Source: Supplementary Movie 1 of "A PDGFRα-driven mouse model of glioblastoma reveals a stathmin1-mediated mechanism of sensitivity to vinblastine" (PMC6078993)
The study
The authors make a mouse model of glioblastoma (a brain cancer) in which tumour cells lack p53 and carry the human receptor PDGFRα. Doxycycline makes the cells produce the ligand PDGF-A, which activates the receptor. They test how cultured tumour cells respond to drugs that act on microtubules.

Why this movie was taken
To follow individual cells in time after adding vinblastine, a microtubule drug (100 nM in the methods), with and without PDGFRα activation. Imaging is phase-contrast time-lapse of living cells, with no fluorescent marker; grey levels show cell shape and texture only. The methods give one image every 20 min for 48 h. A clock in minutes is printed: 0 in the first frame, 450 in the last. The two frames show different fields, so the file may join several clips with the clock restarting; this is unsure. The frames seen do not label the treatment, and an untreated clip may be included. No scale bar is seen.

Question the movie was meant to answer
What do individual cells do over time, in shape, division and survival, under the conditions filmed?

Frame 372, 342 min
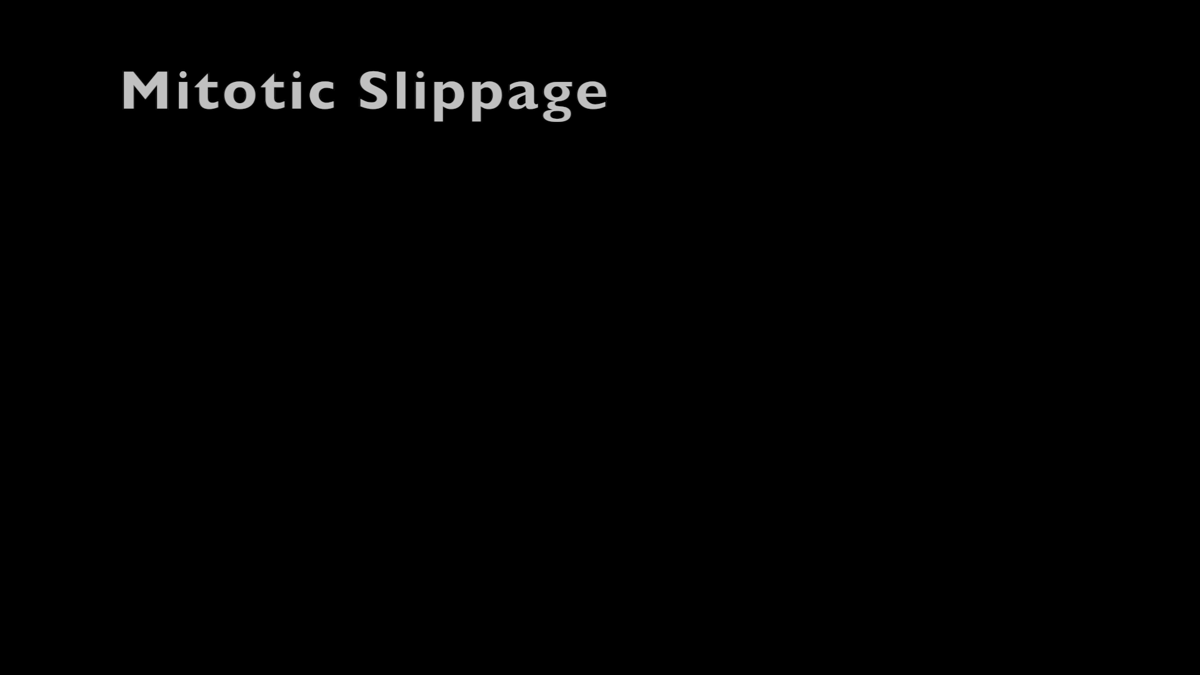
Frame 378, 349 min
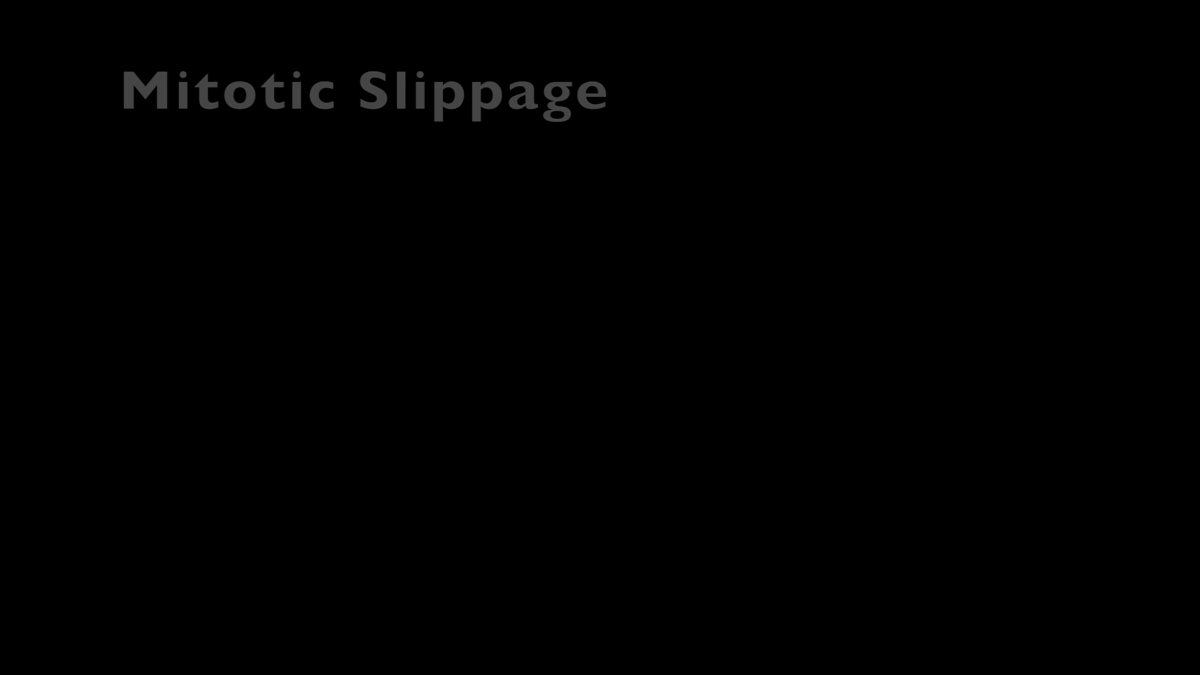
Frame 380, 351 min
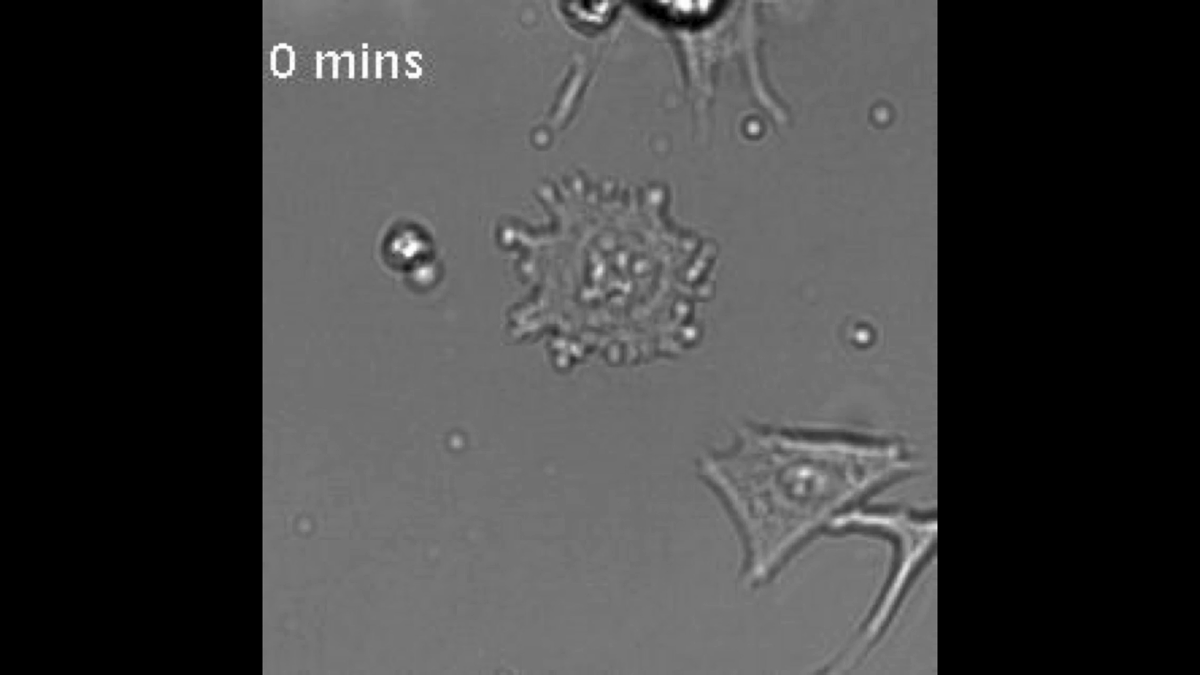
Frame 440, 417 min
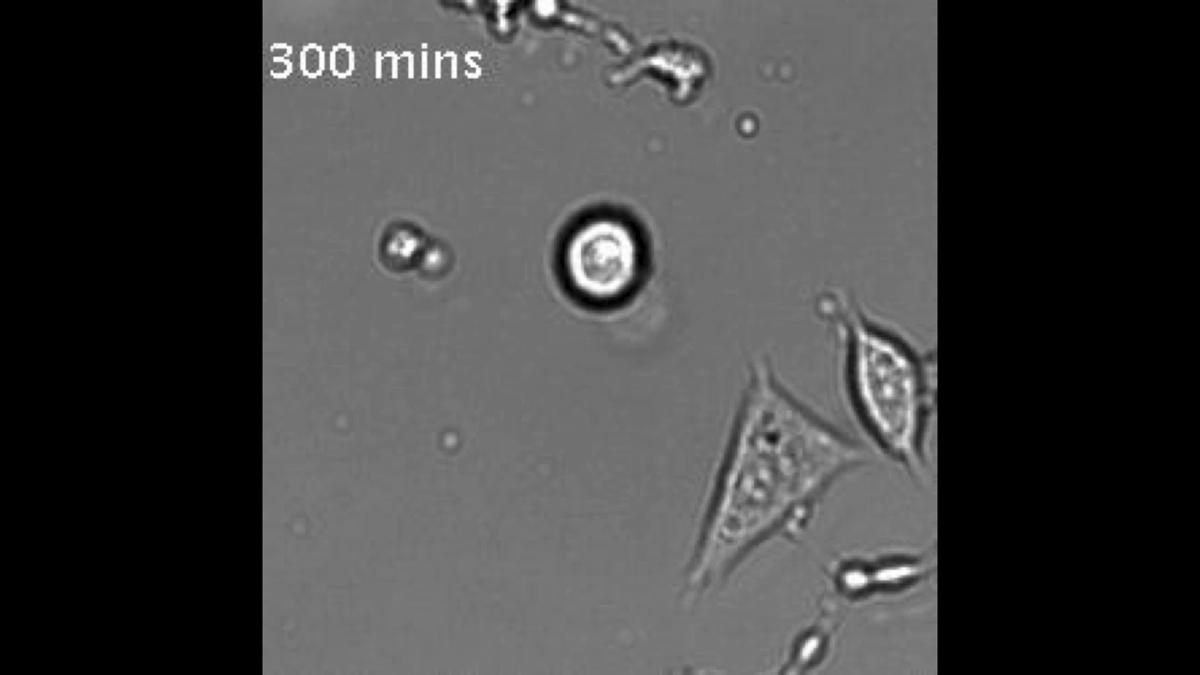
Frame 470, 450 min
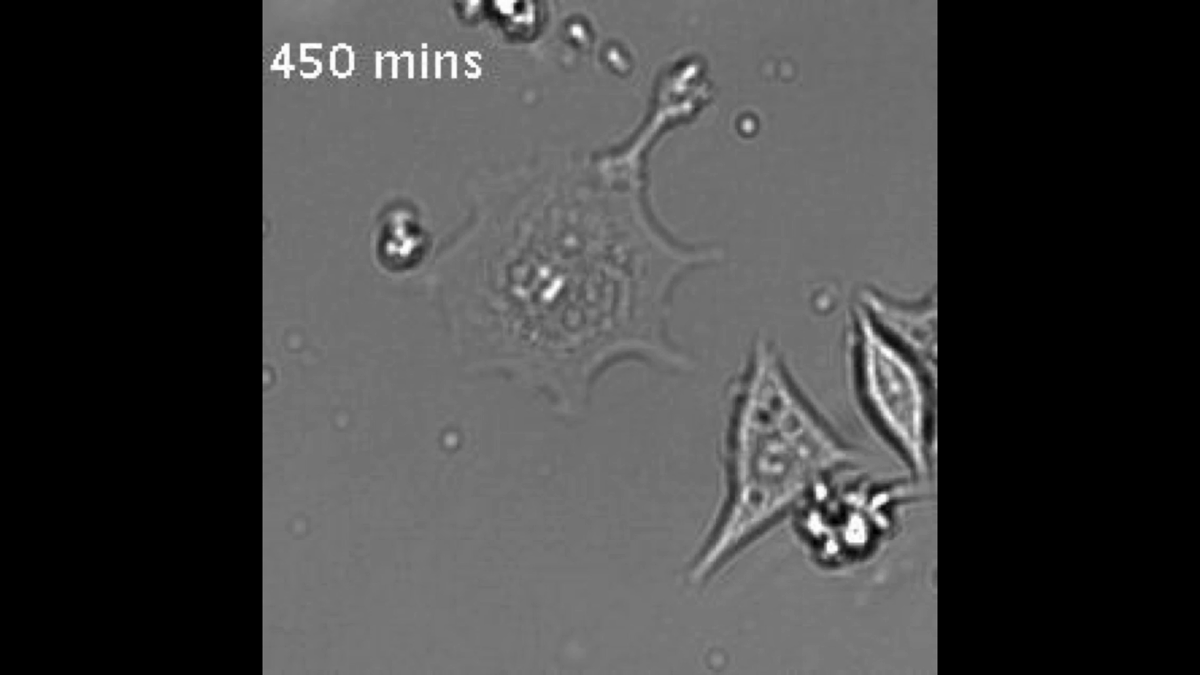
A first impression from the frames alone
A small body is linked to a neighbour's strand, then to the respreading cell as the strand comes apart. Frames: at 200 and 250 min a small refractile body sits alone, at almost the same place as the knobbly body that ends the neighbours' beaded strand at 300 min. It may therefore predate a visible strand, not be simply drawn out by it. By 350 min it has two short legs pointing toward the central cell, whose highest bleb cluster points back at it. By 450 min a narrow stalk joins them and the strand is separate beads. Inference: a cell fragment or process end is handed from one cell to another, by adhesion, fusion or early engulfment. A fibre too thin to see could have joined it to the neighbours from the start, and a process merely passing through the same spot is possible at 50 min spacing.

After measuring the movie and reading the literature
Small body touches two drug-treated cells in turn
In one clip of a brain tumour culture given a microtubule drug, a small isolated body is first joined by a beaded strand from one side and 150 minutes later is joined by a stalk to a cell respreading after failed division; this was seen once, and nothing shows that material passed between the cells.

What cannot be tested comes first. The movie has no label, the slippage clip keeps one image every 50 min, and there is no second movie. Whether material moves between cells, whether the body has a nucleus and whether vinblastine causes any of this are all open. The count is one event in one clip.

The event itself is real. Ten distinct images make up the clip and drift is small. At 200 and 250 min a compact refractile body lies alone above the rounded cell. A path test finds no strand to the neighbour then, while the same test reads 7 to 12 times background at 300-400 min, when a beaded strand reaches the body. The body enlarges, puts out legs, and one leg lengthens towards the cell that is respreading after its failed mitosis. At 350 min it is 14-22 px short of the cell; at 450 min an unbroken stalk joins them. The strand is then at least 64 px away. The 400 min image shows strand and leg together, but contact with the cell at that time is within background. How sharply the strand parts also depends on threshold, since at stricter settings it is already broken at 350 min. 'In turn' is therefore fair; a clean hand-over is not shown.

Where the body came from is less sure. Processes cover or nearly touch its site at 0-100 min, closer than most positions in that row. At 150 min, just before it appears, the measured distance is 47 px and no better than chance. The early processes and the later strand may also belong to different cells. My best account, at about even odds, is a process end left on the glass that sticks to one cell and then another. A fibre too thin to see, or apoptotic debris, could do the same.

The claim that a fragment is passed into the slipped cell is not supported. The body is still outside in the last image, and the cell's taut concave edge fits anchoring. About three similar bodies in the other vinblastine clip are not seen to join a cell, and refractile compact objects also occur in the normal-division clip, so no link to the drug is shown.

Fig. 4a prints most of these images without marking the body, and the text and supplementary figures on this experiment do not mention it. Cells without microtubules are known to rupture into motile pieces, and dying cells shed beads from strings. What remains new is the order of contacts in a single event. The original 20 min images and two-colour labelling would settle it.

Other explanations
1. The body was always part of a neighbour's process, joined by a fibre too thin to see (25%). For: thin beading processes in the field; compression would erase a faint fibre, since path values at 200-250 min are below background. Against: the same test is strongly positive from 300 min.
2. Apoptotic beaded protrusion or debris that sticks to the cell (15%). For: beads-on-a-string and shed beads (PMC4490561); the upper cells are refractile. Against: enlargement and changing legs.
3. Real transfer, fusion or early engulfment (5%). For: continuous outline at 450 min. Against: the body is still outside in the last image, and phase contrast cannot test continuity.
4. Drifted or floating debris, or chance overlap (5%). For: the 150 min distance is no better than chance, and compact refractile objects also appear in the untreated clip. Against: the body stays in place and puts out legs.
A separate question is who built the stalk. The leg was present from the body's side at 350 and 400 min, but 50 min spacing also allows a protrusion of the cell to have met it.
Drift or splice artefact: below 2%.

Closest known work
Nearest: PMC7265309 (opened). Dendritic cells without microtubules (nocodazole) fail to retract protrusions and rupture into motile pieces. Same: microtubule drug, detached and possibly motile pieces. Differs: cell type and confinement; the passages read describe no piece joining another cell.
PMC4490561 (opened): apoptotic monocytes form beads-on-a-string protrusions whose beads shear off. Differs: death programme, cell type.
PMC7226329 (opened): nanotubes and glioma tumour microtubes link cells, formed by outgrowth or by cells moving apart. Differs: no fragment linked to two cells in turn in the passages read.
PMC10826056 (opened): glioblastoma retraction fibres and migrasomes; purified material averages about 0.3 micrometre. The body here is about a third of a rounded cell's diameter, so probably much larger (no scale bar).
PMC7614879 (opened): retraction fibres are severed in Ras cells and guide respreading. Differs: the cell's own fibres.
Seen only as search results, not opened: PMC6345402 (vinblastine and glioma traction), PMC7617726 (migrasome review).
Left as new: only the order of contacts, in one event.

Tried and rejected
Apoptosis-clip parallel for shedding: by eye the body at 100 min lies near a process seen at 0 min, but its distance to structure (5 px) is no better than chance (41% of positions as close), so it is withdrawn as support. Body against process at 150 min: no better than chance (68%). Contact at 400 min: not resolved. Lower-right break and re-link: the path test does not separate 300 min (minimum 6.4) from other times (7.5-10.2), so it is left out. Radial edge profile for directed spreading: unusable because thin edges broke the threshold. Left debris as a second contact: no stalk resolved. The census missed the body at 200 min because it touches a small particle, and it picked up weak cell texture in the normal clip, so counts are approximate. The literature searches gave no matching report in their listed results; that is not proof of absence. The first version of this report named one paper by a wrong identifier; it is corrected here.

